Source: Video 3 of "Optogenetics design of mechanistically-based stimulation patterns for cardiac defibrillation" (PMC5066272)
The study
The authors built a fast wide-field macroscope with a steerable blue laser to map and control electrical activity in whole, isolated, perfused mouse hearts, and used it to test light stimulation patterns against ventricular tachycardia.

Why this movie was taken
It belongs to a pair comparing point stimulation at the apex by an electrode and by blue light (473 nm). From the order in the text this is probably the light-stimulated one, but no label confirms it. The heart expresses channelrhodopsin-2 (H134R, fused to tdTomato) in cardiac muscle, is stained with the red-shifted voltage-sensitive dye di-4-ANBDQPQ, and has contraction blocked with blebbistatin. Single panel: fluorescence change (ΔF/F0) in colour over the heart, cyan for baseline and red for electrical activation, without averaging in space or time. Recorded at 2,000 frames per second; the printed clock runs from 0.0 to 74.5 ms. No scale bar; one pixel is about 0.1 mm.

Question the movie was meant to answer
Where and when does electrical activation appear on the heart surface around a point stimulus, and how does it compare with the other stimulation method?

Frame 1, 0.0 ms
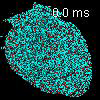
The ventricular muscle is electrically at rest, between beats, with its myocytes presumably held near −80 mV by inward-rectifier potassium current. The dye signal sits at baseline from the base, where the ragged projections are probably the atria and vessel stumps, to the rounded apex at the far end. Isolated pixels read as activated, but they are scattered over the whole heart without forming a patch or front. Coupled myocytes could not fire in such a pattern, so this is noise in unaveraged data.

In a normal beat, the Purkinje network delivers excitation to the ventricles. Sodium channels then drive each myocyte's upstroke, and gap junctions pass current to its neighbours, faster along the fibres than across them. Here a point stimulus at the apex is meant to replace that input. If it is light, channelrhodopsin-2 will open and carry an inward cation current, depolarizing the lit myocytes directly; an electrode would instead impose current from outside. Either way, a wave should follow only if enough cells reach threshold together to excite the resting muscle around them. With blebbistatin uncoupling contraction from voltage, the dye can report where activation starts and how it spreads. Nothing in this frame yet shows a stimulus or a response.

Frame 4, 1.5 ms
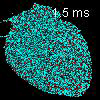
The ventricles remain essentially at rest, with no coherent activation yet. The voltage signal stays at baseline from base to apex, and the activated-looking pixels change position every half millisecond, whereas a myocyte that had truly fired would stay depolarized for many milliseconds. Slightly more of these pixels lie in the muscle near the apex at 1.0 and 1.5 ms, where a response would be expected, but they do not hold their places or join up, so this is at most a hint.

Mouse ventricle typically conducts at roughly 0.3–0.7 mm per ms, so a wave launched at 0.0 ms would probably have recruited a continuous patch by now. Either the stimulus has not begun, or the apical cells are still charging toward sodium-channel threshold. If the stimulus is light, channelrhodopsin-2 would need about a millisecond to open, then more time to depolarize cells whose charge drains into resting neighbours through gap junctions. The frames cannot separate these possibilities.

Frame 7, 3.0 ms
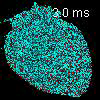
The ventricles are still without a propagating response at 3.0 ms, and nearly all of the muscle stays at the resting dye level. The faint excess of activated pixels along the apical margin at 1.5 ms did not last, so it was probably noise. A slightly better candidate now lies in the apical third, a little inward from the tip. There, one spot reads depolarized at both 2.5 and 3.0 ms, and a second strong spot appears beside it at 3.0 ms. Two or three pixels are too few to call activation, since similar flickers occur elsewhere.

If the spot is real, some myocytes there may be nearing or crossing threshold while their resting neighbours draw off current through gap junctions, which delays a small source from launching a wave. Subthreshold charging could also be hidden in the noise. A true focus should hold its place and widen within the next millisecond or two, whereas noise should vanish.

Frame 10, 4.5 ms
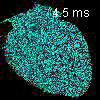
The ventricles are still at rest at 4.5 ms, and the possible focus seen in the apical third at 3.0 ms was probably noise. Its depolarized spots neither held their places nor widened. A wave launched there would, at usual mouse conduction speeds, have spread roughly 0.5–1 mm in every direction by now, leaving a patch many pixels wide that even this noisy dye signal should show.

The only grouping now is a loose scatter of high readings in the lateral ventricular wall, about midway between base and apex. Readings appeared near there at 3.0 ms too, but they come and go between resting-level pixels. Firing myocytes would recruit those electrically coupled neighbours, so this is probably not a focus, and it is far from the intended apical site.

The apical myocytes have therefore not visibly captured. Stimulation may not have begun, or their depolarization may remain below threshold and hidden in the noise.

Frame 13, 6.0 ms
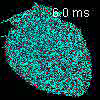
The ventricles remain at rest at 6.0 ms, and no myocytes have visibly captured at the apex. The loose grouping of high readings in the lateral wall grew somewhat denser at 5.0 ms, trailing toward the apex, but nearly all of it was gone at 5.5 ms. Mouse ventricular myocytes repolarize through transient outward and other potassium currents over several to tens of milliseconds, so a patch that had really fired could not return to rest in half a millisecond. This strengthens the case that the grouping was noise.

High readings are back at 6.0 ms, now scattered from base to apex without a front. Their near-simultaneous loss and return across the heart is too fast and too widespread for conduction through gap junctions, so it probably comes from recording or video compression.

The resting muscle should still be excitable, with its sodium channels available. Whether the stimulus has begun, or is charging apical cells below threshold, remains hidden.

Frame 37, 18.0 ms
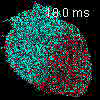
The ventricle has been captured: myocytes beside the apex fired at about 10 ms and now drive a wave toward the base. The muscle there still rested at 9.0 ms, began to depolarize at 9.5 ms and formed a clear small patch on the lateral side of the apex by 10.5 ms. That patch was nearly 3 mm across by 12.0 ms, and by 18.0 ms activation fills about 40% of the visible ventricle, while the basal muscle and the side away from the wave still rest.

Sodium current in newly fired cells probably passes through gap junctions, bringing resting neighbours to threshold. The edge advanced roughly 2–3 mm in 6 ms and stayed continuous, so regenerative spread fits better than a fixed zone of direct stimulation. It moved at about 0.6 mm per ms up the lateral wall but only 0.40–0.45 mm per ms across the ventricle. Faster conduction along fibres could explain that, although surface curvature and deeper paths also alter apparent speed.

Cells near the origin still read depolarized, so the wave has no clear repolarizing tail yet. The steady growth also confirms that the earlier flickers were noise. It cannot distinguish channelrhodopsin current from electrode current as the trigger.

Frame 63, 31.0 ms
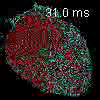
The wave has swept the whole visible ventricle, and the muscle that fired first is entering early repolarization behind it. By 25.0 ms nearly nine-tenths of the ventricle had fired, with only the basal wall on the far side still at rest. Those last cells were recruited by about 28 ms, so crossing the visible surface took about 18 ms, and the front stayed continuous to the end. That fits continued gap-junctional conduction.

At 31.0 ms the basal half still reads strongly depolarized, while the apical half is a mixture of high and low readings, having lost roughly a quarter of its peak signal. This first, partial recovery therefore follows activation order, as early repolarization also does in other mouse hearts [PMC7953022]. Transient outward and other fast potassium currents probably produce it.

The ragged basal projections show a weaker rise together with the neighbouring base at about 27 ms. It could be ventricular muscle at the root, or ventricular signal spilling into them through scatter or compression, so whether any atrial cells fired cannot be told. No second wave or re-entry is visible, as expected if the tissue behind the front is still refractory.

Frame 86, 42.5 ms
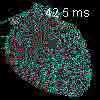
The ventricle is about half repolarized, and recovery no longer follows the order in which the muscle fired. By 36.5 ms apex, mid-wall and base had lost similar shares of their peak signal, and at 42.5 ms each still holds about half of it. The basal block that was solid at 31.0 ms broke up quickly, because those late-firing myocytes fell to half of their peak about as early as apical cells that had fired up to 18 ms before them. The base still looks slightly more depolarized mainly because its peak signal was larger.

The first cells to fire therefore stay depolarized longest and the last recover fastest, which evens out repolarization. In paced rat hearts the same pattern is attributed to gap-junctional current, with resting or recovering neighbours pulling on each cell [PMC3792354], and that probably acts here too. Potassium currents outweighing fading calcium current should drive the decline itself. Nothing here tests excitability.

The burst of strong high and low readings everywhere at 42.0 ms is gone half a millisecond later, so it is a video-encoding effect, not a second activation. No patch grows and no front returns.

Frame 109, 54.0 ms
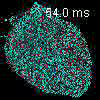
The ventricular myocytes are still in slow late repolarization: at 54.0 ms roughly a third of the peak dye signal remains from apex to base. The faint depolarized clusters of 42.5 ms have thinned, but what replaced them is duller than true rest, not a return to it. The decline is gradual, from about 0.4 of peak at 48.0 ms, and nearly uniform over the heart, with the apical muscle that fired first now recovering last if there is any difference.

Mouse ventricular action potentials end in a low, slow phase, probably because the fast potassium currents have done their work while small inward currents, including sodium–calcium exchange, still oppose the remaining outward current. That fits a fall shared by the whole tissue, though the dye alone cannot name the currents. Sodium channels should be recovering from inactivation as voltage falls.

The strong scattered readings at 48.0 and 54.0 ms, like those at 6.0 and 42.0 ms, fall on a 6 ms spacing, so they are probably video refreshes rather than firing. No patch grows at the apex or elsewhere, so neither re-entry nor a second captured beat is visible.

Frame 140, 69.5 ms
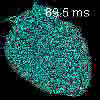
The ventricle is nearing rest between beats, and its muscle shows no new electrical event through 69.5 ms. The slow tail is still fading: about a fifth of the peak dye signal remains at 63.5 ms and roughly a tenth at 69.5 ms, much the same at apex and base. A small group of high readings in the lateral wall toward the apex at 66.5 ms is gone at 67.0 ms, too brief for a mouse action potential.

Inward-rectifier current is probably bringing the myocytes back to rest and holding them there. The last cells fired about 40 ms earlier, so most sodium channels should again be available and the muscle excitable. Continued silence therefore argues against sustained re-entry or a visible triggered beat, though it does not test excitability. Isolated mouse hearts usually beat every 150 ms or more, so this pause is too short to imply suppressed pacemaking.

The strong scattered readings do not recur at 66.0 ms, so the earlier 6 ms pattern is not strict, although a video-encoding cause remains likely.

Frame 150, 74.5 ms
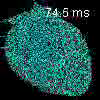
The ventricle is almost back at rest as the recording ends, with roughly a tenth of the peak dye signal still above the starting level. Brief clusters of high readings in the lateral wall at 72.0 ms and inside the apex at 73.5 ms neither persist nor widen. At 74.5 ms, high readings are somewhat denser across the apical half and lateral wall, but resting pixels separate them. Their sudden appearance over several millimetres without a growing focus makes noise or compression likelier than a new wave, though the movie ends before persistence can be tested.

Overall, the heart shows one captured response: activation began beside the apex at about 10 ms and reached the far basal wall by about 28 ms. Early repolarization followed the same order, but from about 36 ms the whole ventricle recovered nearly together. That fits a local trigger followed by regenerative sodium current and gap-junctional spread, with the same coupling evening out recovery. Once launched, such a wave depends mainly on the tissue, so this movie alone cannot identify light or electrode as its trigger, or compare their capture.

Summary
The ventricle worked as an electrically coupled sheet: a local response beside the apex became a travelling wave. The muscle rested through 9.0 ms, fired on the lateral side of the apex at about 10 ms, and held a depolarized patch nearly 3 mm across by 12.0 ms. In newly fired myocytes, sodium current probably passed through gap junctions and excited resting neighbours. The wave filled about 40% of the visible ventricle by 18.0 ms and reached the far basal wall by about 28 ms. Its apparent speed was typically about 0.5 mm per ms, taking one pixel as 0.1 mm, within the range mapped in other mouse hearts [PMC3106008, PMC8490461].

Recovery had two phases. By 31.0 ms the apical half had begun a partial recovery while the base stayed depolarized, so early repolarization followed activation. From about 36 ms all regions then declined together, to half of peak at about 42 ms, a third at 54.0 ms and a tenth near 70 ms. Potassium currents probably drove this repolarization. No second wave or re-entry was seen. Blebbistatin blocked contraction, so the movie reports the electrical half of the heartbeat only.

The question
Where and when is answered: activation appears beside the apex at about 10 ms, spreads as one continuous front, and is complete by about 28 ms. The printed clock has no stimulus marker, so latency cannot be measured.

The comparison is partly answered by Supplementary Video 2, which shows what appears to be the same heart with another apical response. There the first muscle fires at about 14.5 ms, roughly 1.3 mm away on the opposite side of the apex, and the wave reaches the far base by about 30 ms. The order of activation is very similar (correlation 0.90 across the surface), with apparent speeds of about 0.5 mm per ms in both. The two triggers therefore launched much the same tissue-driven wave. Neither movie is labelled as light or electrode, and the offset in onset could reflect stimulus timing, so no advantage of one method can be claimed.

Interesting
First, the myocytes that fired first stayed depolarized longest: local duration shortened by about 0.9 ms for every millisecond of later activation. Late repolarization was therefore nearly synchronous. Paced rat hearts behave similarly, through current flowing between coupled cells [PMC3792354]. Channelrhodopsin current lingering near the apex is another possibility, but Supplementary Video 2 shows the same trend or a stronger one, so light alone is unlikely to explain both if one is electrode-paced. I am fairly sure of the pattern, less of its cause. Moving the pacing site to the base in the same heart should reverse the gradient if coupling causes it.

Second, excitation advances as one front, with no breakthrough ahead of it. Supplementary Video 1, apparently the same heart in a different activation, shows two separate early sites at 5 ms and fires most of the surface in about 6.5 ms, against about 16 ms here. That looks like Purkinje-delivered activation, so after apical stimulation working muscle probably carried most surface spread. My confidence is moderate, because small breakthroughs could hide in noise. Averaged maps before and after endocardial Lugol's ablation would test this.

Third, the front ran at about 0.6 mm per ms up the lateral wall but only 0.40–0.45 mm per ms across the ventricle. Fibre-aligned conduction could explain this, as could surface curvature or deeper paths. I am fairly sure of the difference, less of its origin. Pacing several sites and mapping fibre angles in the same heart would discriminate.

A residual tenth of the signal remains at the end. Slow late repolarization, slight dye bleaching (this dye dims on depolarization [PMC6481051], so fading would mimic it) or residual motion could each contribute. A longer recording and an unstimulated control would separate these.

